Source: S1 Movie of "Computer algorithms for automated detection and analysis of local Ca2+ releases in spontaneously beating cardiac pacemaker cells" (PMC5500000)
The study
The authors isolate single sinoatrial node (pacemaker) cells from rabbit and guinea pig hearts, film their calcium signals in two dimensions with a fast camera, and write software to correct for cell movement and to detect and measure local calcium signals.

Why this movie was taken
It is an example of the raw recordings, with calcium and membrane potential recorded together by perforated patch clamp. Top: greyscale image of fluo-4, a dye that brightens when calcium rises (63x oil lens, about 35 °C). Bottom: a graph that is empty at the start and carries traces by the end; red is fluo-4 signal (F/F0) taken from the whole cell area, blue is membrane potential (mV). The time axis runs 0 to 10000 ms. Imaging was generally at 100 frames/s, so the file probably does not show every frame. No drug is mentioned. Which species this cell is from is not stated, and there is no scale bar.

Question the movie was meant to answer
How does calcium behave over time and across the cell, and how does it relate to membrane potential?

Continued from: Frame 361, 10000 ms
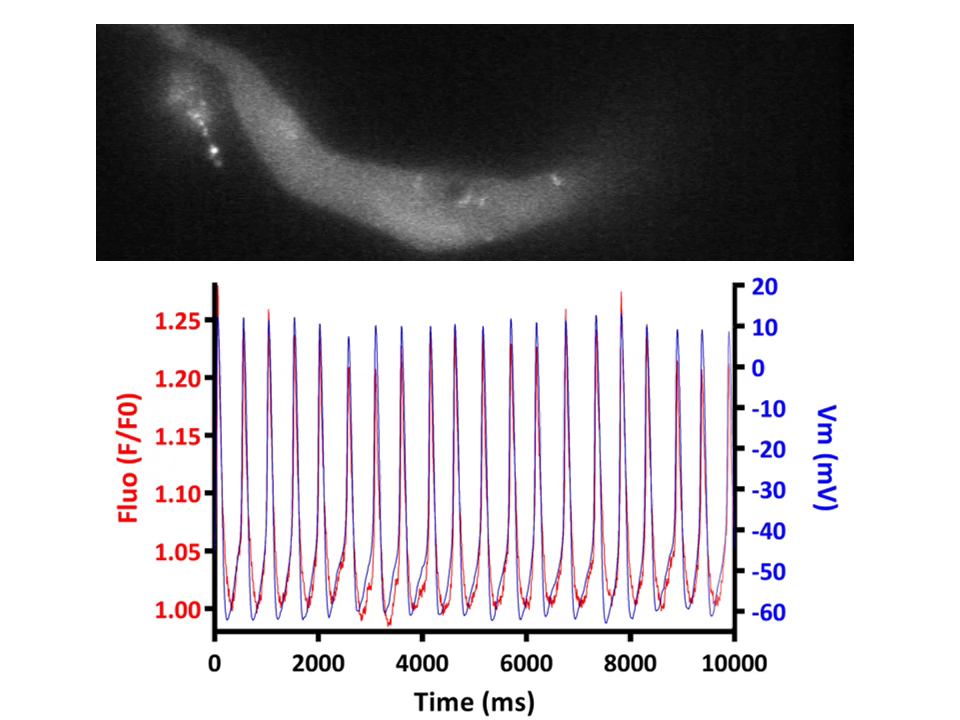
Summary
This sinoatrial node cell beats spontaneously throughout, firing 20 action potentials on the graph's clock at 460-600 ms intervals (mean about 515 ms). The opening image is held until about 1530 ms of playback; after that each cell-wide flash matches one graph beat, with the faint leading edge of the traces a few hundred milliseconds ahead of the image. Each cycle starts from about −62 mV, depolarizes slowly, then peaks at +8 to +13 mV. Fluo-4 rises along the whole in-focus cell, margins slightly ahead of the broad belly, as expected when L-type entry at the surface recruits ryanodine receptors, then falls as SERCA and the exchanger presumably clear calcium.

Local releases occur from the first cycle (the interval ending at 1972 ms) and recur in most diastoles, chiefly at the bend's upper edge and around the dark patch. Fixed granules lie beside both and made early ones hard to separate. The belly and arm release on the falling limb of some beats (3194, 3583, 5806, 6694, 8083 ms). A focal or mechanical disturbance, about 3650-4700 ms of playback, accompanied lower fluo-4 minima. Action potentials remained regular, with modest slowing at graph times such as 2580, 4150 and 8900 ms.

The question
Partly answered. Each action potential is paired with a cell-wide calcium transient, and calcium reaches its minimum roughly 50-150 ms after voltage does. Both signals then climb together before the upstroke. Diastolic calcium is patchy. A clear bend flare appears in about 12 of 19 cycles, roughly 30-260 ms before the next calcium peak, with other releases left of the dark patch and on its taper side. Their order changes between cycles, as partly independent clusters would show. Causation is not shown: exchanger current was not measured or blocked, and only about one recorded image in three is available.

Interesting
1. Release regions differ in phase. The bend and dark-patch areas release in diastole, while the belly and arm can release during the fall of a beat; in rabbit cells releases also begin on that falling limb (PMC3695077). The belly rises late and dims last even in beats without a belly release, so geometry contributes. Moderately sure. Test with full-rate imaging, then ryanodine receptor and SERCA immunostaining of the same cell.

2. The presence of a bend flare does not shorten the cycle. Cycles with a clear one averaged about 530 ms against about 490 ms for the rest, perhaps because longer diastoles give it more time. In rabbit cells shorter cycles had earlier, more overlapping releases (PMC3695077), so the whole ensemble may matter more than one site. Transient size is also loosely linked to interval: the 7830 ms beat was large after about 500 ms, the delayed 2580 and 8900 ms beats small. Low confidence. Test by correlating all releases with interval over hundreds of beats, and store content with caffeine pulses.

3. The small, late 2580 ms beat falls near the start of the disturbance, when the cell shifts slightly. Focus can change fluo-4 but not voltage, so mechanical strain might have altered pacing, although the shift is clear only from about that beat onward. Speculative. Test with controlled stretch, with and without a stretch-activated channel blocker.

